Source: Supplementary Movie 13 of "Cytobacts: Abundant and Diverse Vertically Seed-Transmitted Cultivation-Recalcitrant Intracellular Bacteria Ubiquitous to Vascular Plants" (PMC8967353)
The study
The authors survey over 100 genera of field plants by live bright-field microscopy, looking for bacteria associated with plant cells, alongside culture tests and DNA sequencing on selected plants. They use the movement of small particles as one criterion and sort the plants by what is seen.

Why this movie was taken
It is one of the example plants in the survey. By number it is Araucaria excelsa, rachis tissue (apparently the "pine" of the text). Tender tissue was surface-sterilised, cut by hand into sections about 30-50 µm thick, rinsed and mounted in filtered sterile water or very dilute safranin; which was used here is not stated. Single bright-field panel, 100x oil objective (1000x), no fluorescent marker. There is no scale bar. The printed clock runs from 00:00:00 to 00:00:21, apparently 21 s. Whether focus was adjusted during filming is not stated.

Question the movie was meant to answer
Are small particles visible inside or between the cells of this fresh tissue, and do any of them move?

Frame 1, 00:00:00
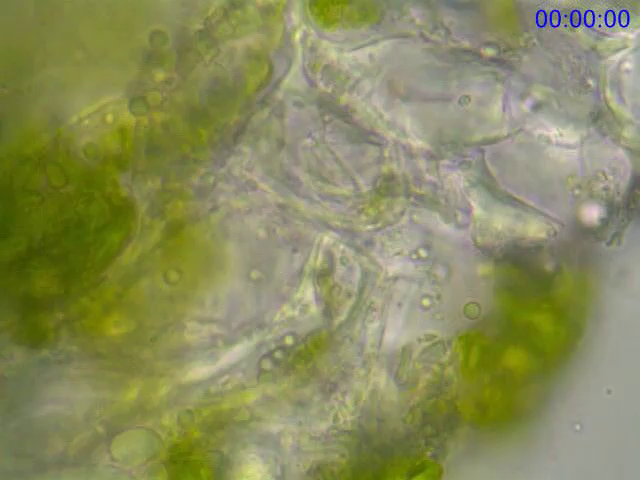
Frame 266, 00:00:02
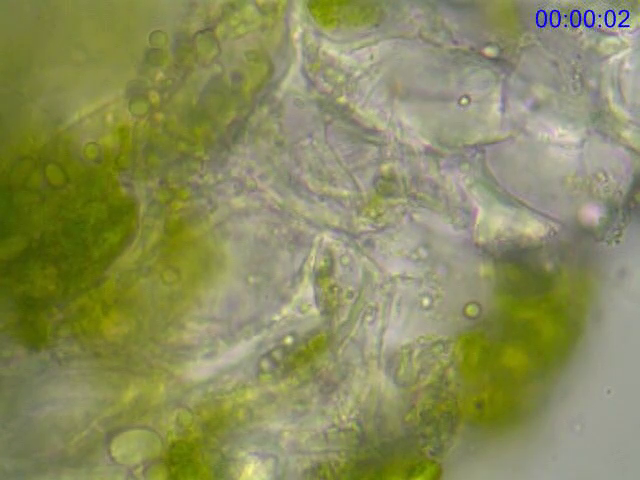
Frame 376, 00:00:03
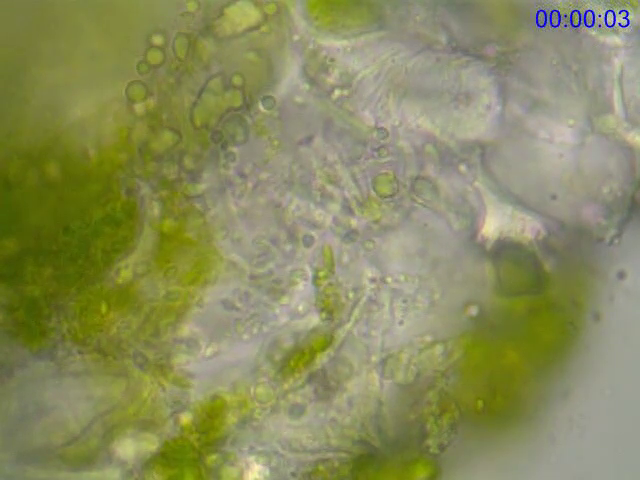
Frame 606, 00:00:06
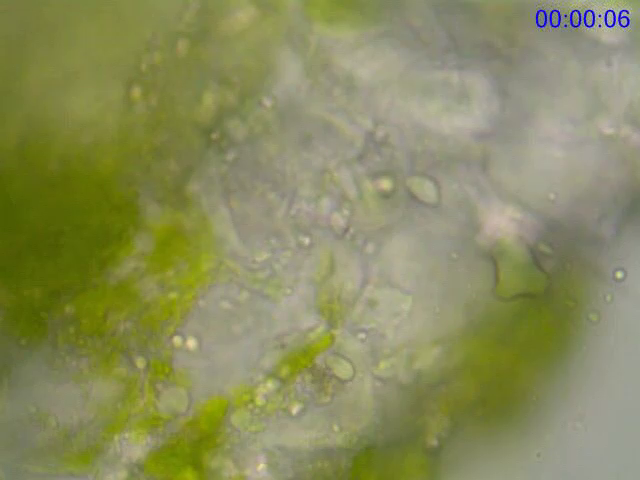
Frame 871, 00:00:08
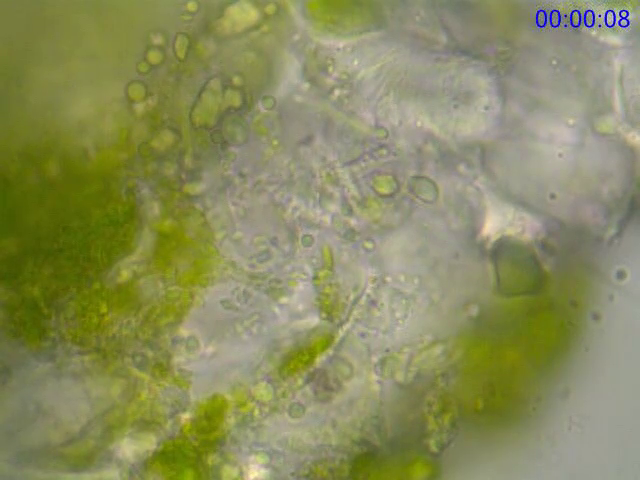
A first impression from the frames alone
Neighbouring compartments differ in whether inclusions move, and size does not predict it. Seen: at least four round bodies jitter independently at frames 1-266, and three still do near 14 s. The lone body and the finer granular clusters in adjacent cells keep their places, and do so again when their layer returns. Established: in water, smaller particles should diffuse faster. Inference: the local medium decides mobility, with watery sap or released fluid in one compartment and cytoplasm, gel or wall contact in the others. This matters for the survey, because particle movement may report how fluid a cell's contents are rather than whether bacteria are present.

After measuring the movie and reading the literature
A few inclusions wander, not those first reported
In this single conifer section the round bodies said to jitter beside the green mass are as still as the cell walls, while four other small bodies to their left wander at random for the first two seconds; inclusions do differ in mobility, but not where first reported, and the same laboratory had already described such variation between cells.

The first reader saw round bodies jittering in the pale compartment beside the green mass, and still bodies next to it, and inferred that local fluid decides mobility. The measurement goes against the first half: 0 of 8 bodies tracked in that compartment move at steady focus (frames 1-193). Their squared displacements stay near 0.02-0.09 square pixels, as do the walls, and montages show them in place. The lone body and granular cluster are also still, as reported.

The broader idea that inclusions differ in mobility does hold, elsewhere. A blind scan of 260 spots found four that wander, left of the bright wedge. At 12 kept frames their squared displacement is 1.0-4.5 square pixels, and none of 74-178 background patches of matched trackability moves as much. Their steps are nearly uncorrelated. The tracker recovers synthetic jitter of 0.2 pixel.

This is limited to about two seconds. Near 13 s only one of the four, M2, is clearly visible and plausibly still moving; focus drift makes matched background patches move too. A fifth candidate failed the background test. Apparent sizes overlap between movers and still bodies, but four movers are too few to say that size does not matter.

The likeliest reading is that a few inclusions are free in fluid while most are attached or embedded. That cause is inferred. Flat traces of the still bodies lean toward attachment. One mover, M1, spreads faster than simple diffusion at short times, so transport is not excluded. No scale bar, membrane marker or viability test exists, the compartment borders around the movers are blurred, and no body is identified as bacterium or organelle. The deciding tests (plasmolysis, viability dye, beads, locked focus) cannot be run on this file.

Elsewhere, Capsicum (Video 6) shows moving particles in a clear lumen and still bodies at its edge; okra (Video 12) shows no distinct mover class. So 1 of 2 tissue movies gives a looser parallel.

The source paper already lists this plant among those with no or occasional motile particles and abundant still ones. Its figures of live tissue and Tables S1-S4 do not show this plant. The nearest earlier report, in banana by the same lead author, says motility varies from cell to cell, is abundant in cut or disturbed cells, is absent in some fields, and appears under gentle pressure. In lace plant, organelles in the vacuole show Brownian motion that stops after tonoplast rupture. What remains new is only one relocated, tracked example: four bodies in one section.

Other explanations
1. Active cytoplasmic transport in a living cell (about 13%): nearly uncorrelated steps speak against common streaming; M1's MSD rises about fivefold from lag 1 to 4 (0.416 to 2.05), faster than plain diffusion, which speaks for some drift or transport.
2. Bacterial motility (about 5%): MSD at lag 1 is 0.1-0.4 against 4.1 px2 for Video 1 bacteria, and no runs are seen; identity untested, and non-swimming bacteria would also only jiggle.
3. Focus, compression or low-contrast tracking artefact (about 7%): excluded as a sole cause at frames 1-193 by matched patches (0 exceed) and kymographs; not excluded for the later window.
4. The reported jitter in the named compartment is real but below detection (about 3%): 0.2 px steps are recovered. Refocusing after about frame 200 changing the look of bodies is a likelier source of the impression (inference).
5. Real but purely size-driven difference (about 2%): sizes overlap, though blurred.

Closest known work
PMC4038436 (opened), nearest: banana sections, same lead author. Motility varied from cell to cell, was abundant in cells 'cut through or disturbed', while in some fields particles 'were not obvious or remained static', and gentle pressure made such granules motile; callus cells with crowded contents had few motile units. Same: mobility varies with cell and disturbance. Differs: banana, particles <=1 um read as bacteria, no tracking in passages read. Left as new: only a tracked example in one conifer section.
PMC3466136 (opened, passages): lace plant organelles show Brownian motion in the vacuole, more in dying cells, ceasing after tonoplast rupture. Same: non-bacterial bodies move or stop with cell state. Differs: identified organelles, developmental death.
PMC7912260 (opened, passages): grape culture particles with Brownian-like motion, including vacuolar particles; motion lost with strong stain.
PMC8967353 (opened, passages): the source.

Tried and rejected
Jitter of the named bodies: searched by tracking and not found. Change maps did not single out that compartment. Later persistence of all four movers: rejected after the matched-patch test. In the blind scan at frames 1260-1380 only (250,277), that is M2, and (192,375) stood out. Frames 1385-1489: rejected, walls shift with focus and even still bodies rise to 0.2-0.8 px2 at lag 12. Frames 1885-2113: large tracker values come with collapsed correlations and refocusing. Uncorrected MSD in Videos 6 and 12: dominated by stage/focus motion, replaced by a check. First size script failed, replaced by LoG scale. Physical diffusion constants not given: no scale bar in the movie. Searches on viscosity probes and microrheology gave nothing on plant inclusions.

